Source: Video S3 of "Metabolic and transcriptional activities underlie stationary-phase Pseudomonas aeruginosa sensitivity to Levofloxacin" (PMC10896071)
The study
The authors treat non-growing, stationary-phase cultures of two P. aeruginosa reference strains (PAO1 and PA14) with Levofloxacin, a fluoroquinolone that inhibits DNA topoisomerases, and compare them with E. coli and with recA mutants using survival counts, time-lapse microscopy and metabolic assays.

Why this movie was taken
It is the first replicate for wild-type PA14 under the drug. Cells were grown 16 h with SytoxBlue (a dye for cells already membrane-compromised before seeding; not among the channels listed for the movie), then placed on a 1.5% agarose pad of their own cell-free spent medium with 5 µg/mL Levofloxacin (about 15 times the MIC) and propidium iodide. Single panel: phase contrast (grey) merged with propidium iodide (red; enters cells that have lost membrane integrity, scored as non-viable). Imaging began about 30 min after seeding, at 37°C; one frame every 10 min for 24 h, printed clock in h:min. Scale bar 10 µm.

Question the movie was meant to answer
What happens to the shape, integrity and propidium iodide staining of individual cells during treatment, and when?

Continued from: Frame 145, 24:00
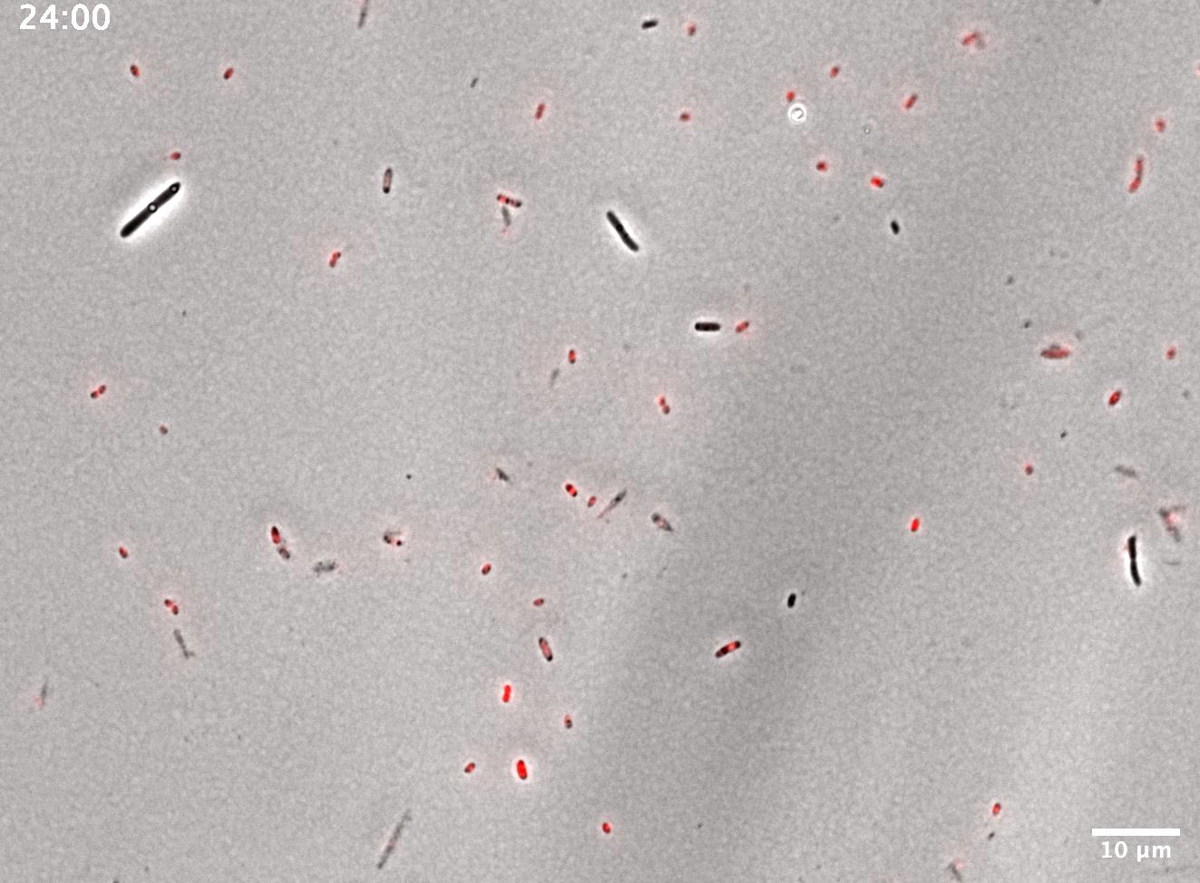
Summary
Stationary-phase PA14 cells stay alive only while an intact envelope holds in their contents. Levofloxacin traps topoisomerases on cut DNA, and here envelope failure follows, spread over a day and differing between cells. At 00:00 most cells are dense short rods, and about two in five already carry propidium iodide. Roughly three quarters of the others enlarge clearly and some divide by about 01:10, so this population is not fully non-growing. Quiet membrane breach appears by 00:40. Abrupt lysis begins by 01:20 and recurs until 11:20, mostly in cells that had elongated, with one late case at 17:40. Three dying cells are caught after losing rod shape within one frame: as stained spheres at 08:20 and 09:50, and as an oval at 09:10. Small, static rods mainly stain without bursting. Elongation slows after about 12:00, but one cell grows and constricts until about 23:30. By 24:00 about seven dense cells still largely exclude dye, including one that grew from 1.7 to 9 µm. DNA damage, SOS and pyocin-linked lysis could connect drug to envelope, but none is visible here.

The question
The movie answers partly. Descriptively it is clear: many cells elongate, several divide, and a few approach filaments (compare 00:00, 04:20 and 12:10). Integrity fails by staining with the outline kept, by staining followed by collapse, or by lysis to a pale ghost. New staining appears from 00:40 to about 18:10. Of about 39 initially unstained cells, at least 17 show abrupt loss of a dense body in themselves or a daughter, and about 14 only stain. What it cannot settle is cause: there is no untreated control, cells dead at 00:00 cannot be dated without SytoxBlue, faded ghosts can escape propidium iodide scoring, and dye exclusion does not prove viability.

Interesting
1. Growth history and RecA both seem to shape how a cell dies. Growers often burst; small static rods leak. In the study's first PA14 *recA* mutant movie, most unstained cells also elongate, yet nearly all deaths are stained rods and one lysis was seen. That fits RecA-dependent pyocin endolysin, known to drive explosive lysis elsewhere (PMC4834629). Moderately sure; few cells. Test by tracking lineages in *lys* mutants with SOS and pyocin reporters, with and without drug.

2. Fates after early growth diverge. The rod beside a stained cell above the centre reaches about 3 µm by 02:50, then arrests and stays dense. The daughter whose sibling burst at 01:20 instead grows slowly to 5.8 µm and constricts deeply at mid-cell. Persistent growth is clear; late septation is likely. Slow growth may limit damage, or this cell may carry few breaks. Test by washing out drug, following regrowth, and imaging FtsZ and a DNA-break reporter.

3. Cytoplasmic indentations can reverse. One rod above the centre opens a gap by 18:30, closes it by about 21:00 and never stains. A central rod notches from 05:00, recovers by 08:10, regrows, and bursts at 17:40. Both may be reversible plasmolysis; the longest cell's round spots are probably inclusions or vacuoles. Fairly sure of reversal, unsure of causes. Test with membrane and periplasmic markers, osmotic shifts and Nile red.

